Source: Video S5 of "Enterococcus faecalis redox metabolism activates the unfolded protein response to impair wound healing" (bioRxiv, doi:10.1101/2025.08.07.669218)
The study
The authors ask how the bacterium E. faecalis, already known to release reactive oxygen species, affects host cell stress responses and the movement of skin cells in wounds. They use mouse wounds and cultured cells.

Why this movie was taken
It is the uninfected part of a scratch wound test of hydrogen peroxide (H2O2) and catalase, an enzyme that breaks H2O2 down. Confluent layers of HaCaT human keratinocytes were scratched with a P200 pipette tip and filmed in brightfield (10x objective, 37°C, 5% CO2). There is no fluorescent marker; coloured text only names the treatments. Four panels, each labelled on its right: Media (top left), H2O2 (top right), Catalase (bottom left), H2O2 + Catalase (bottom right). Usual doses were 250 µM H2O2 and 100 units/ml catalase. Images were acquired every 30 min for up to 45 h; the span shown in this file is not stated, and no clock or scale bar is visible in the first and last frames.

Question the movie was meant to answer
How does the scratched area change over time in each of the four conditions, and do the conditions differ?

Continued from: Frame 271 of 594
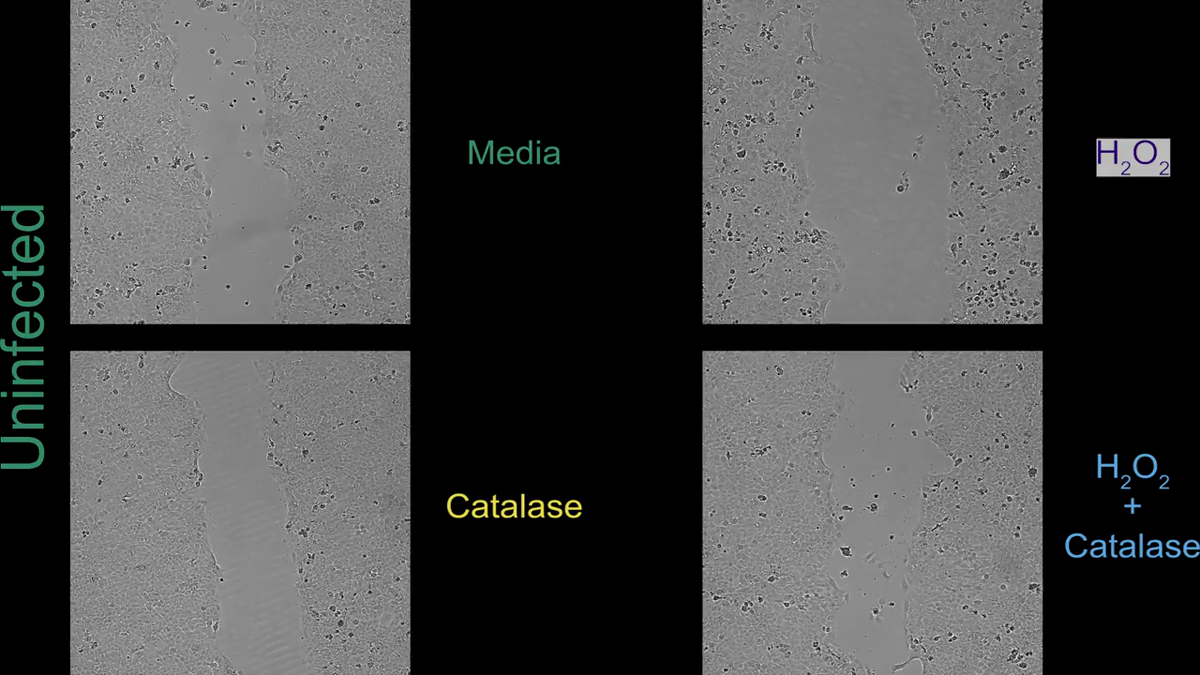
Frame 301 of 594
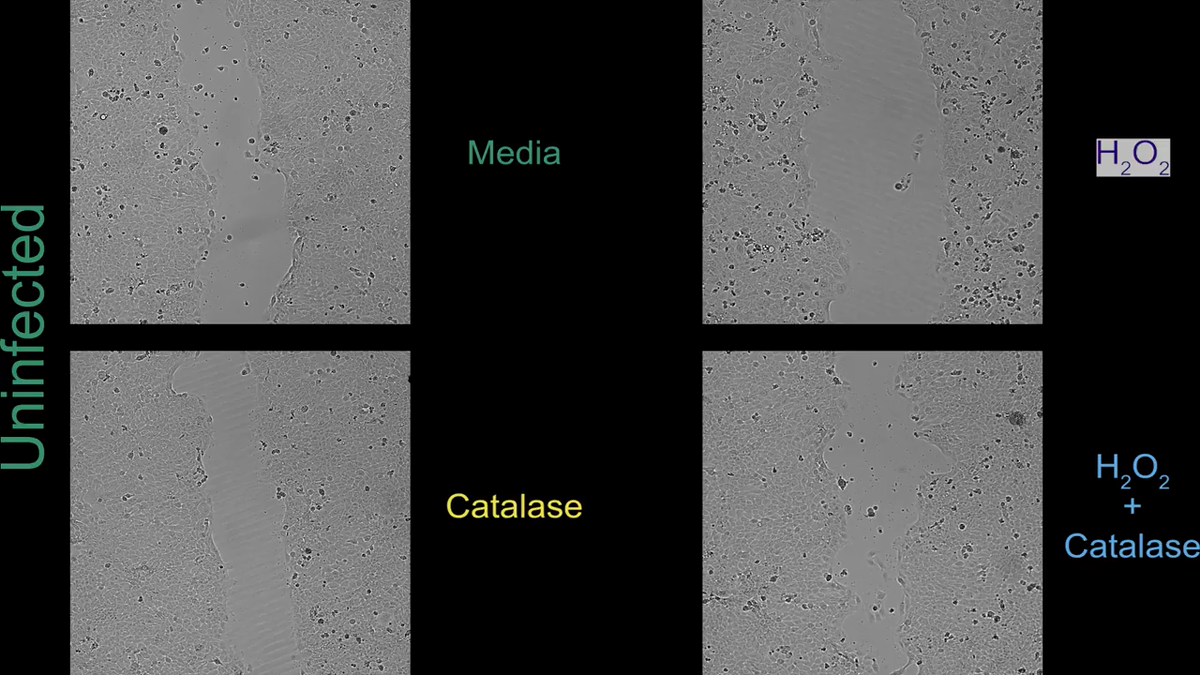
The keratinocyte sheets narrow their wounds a little further, and the H2O2-treated cells still trail. The cells show three further acquisitions, about 1.5 h, and the last new image is then held. Media, Catalase and H2O2 + Catalase lose about 15 to 19% of their remaining gap, and H2O2 about 7%. Part of that contrast arises because the same advance is a smaller fraction of a wider gap, but the H2O2 fronts themselves move at only about three quarters of the others' speed. The peroxide deficit therefore dates largely from the earlier delay and is still growing slowly.

Dark rounded bodies remain crowded in the H2O2 sheet and are slightly more numerous, so injured cells have not been cleared, yet flat margin cells still advance ahead of them. The Catalase arc and the H2O2 + Catalase bay again lag behind their neighbours, fitting locally poor traction or a slow contractile edge. The flat cells stranded in the H2O2 + Catalase gap now lie close to an advancing front. About 24 h after filming began, no wound has closed: the H2O2 gap keeps over 60% of its starting width, the others about a third.

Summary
HaCaT keratinocytes close a scratch as connected sheets: margin cells probably pull with lamellipodia and integrin adhesions, while cadherin junctions carry the cells behind. The file holds 49 different images, about 24 h at one per 30 min; the second half repeats the last image. For about 5 h (to frame 61) no front advanced. By then cells in the H2O2 sheet were already rounding up and fragmenting, and one of its margins had slipped back slightly. The other sheets crept forward by about 8.5 h (frame 103), and all migrated steadily by about 12 h (frame 145).

The H2O2 sheet lagged from the onset of movement, while Media, Catalase and H2O2 + Catalase advanced similarly. By about 19 h (frame 229), the H2O2 gap kept nearly 80% of its starting width, against about 56% in the others. At the end, about 24 h (image held from frame 289), it kept a little over 60%, against about a third.

Peroxide therefore delayed and slowed migration without abolishing it, probably by oxidising adhesion or cytoskeletal proteins and by injuring cells. No wound had closed at the end.

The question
All four scratched areas narrowed, but the H2O2 area narrowed least. Starting widths were similar (frame 1) and the conditions were indistinguishable early (frame 19). H2O2 lagged by frame 103 and clearly by frame 145. Its fronts moved at about half the others' speed up to frame 187 and at two thirds to three quarters afterwards. H2O2 + Catalase kept pace with Media, which implicates peroxide itself, and Catalase alone closed about as fast as Media.

The movie answers the question for these four fields over about 24 h. It shows one field per condition and neither division nor death is marked, so it cannot establish statistical differences or separate slower migration from cell loss.

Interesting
1. Rounded cells accumulate in the H2O2 sheet from the first hours, doubling between frames 19 and 61 before any sheet migrates, and keep rising to the end. Some round up and fragment in place, which fits delayed death better than settled debris. All sheets gain some later, so the excess, about twofold, is the peroxide effect. Its cause is unproven. Test with annexin V, caspase-3/7 and membrane-permeability dyes during filming, with peroxide measured in the medium.

2. Flat H2O2 margin cells advance ahead of rounded ones and speed up after frame 187, yet never match the controls. In other HaCaT cultures peroxide was consumed within about 3 h (PMC12839278), so lasting damage rather than remaining peroxide may limit them. I am confident of the speeds, less of the reason. Test by blocking division with mitomycin C, and repeating or washing out the dose.

3. Concave stretches in Catalase and H2O2 + Catalase lag while neighbouring cells advance (frames 229 to 289). Poor local traction, a curled edge or a slow actomyosin cable could each explain this; HaCaT cable closure is known to be slow and limited to small gaps (PMC4309897). Test with F-actin and myosin imaging, traction force microscopy, and barrier-made gaps that leave the matrix intact.

4. Stranded flat cells in the H2O2 + Catalase gap appear to divide between frames 187 and 229, rounding up and re-spreading as about four cells. Division may thus contribute to closure. The sequence is clear at 30 min steps, though chromosomes are not seen. Test with a nuclear marker.

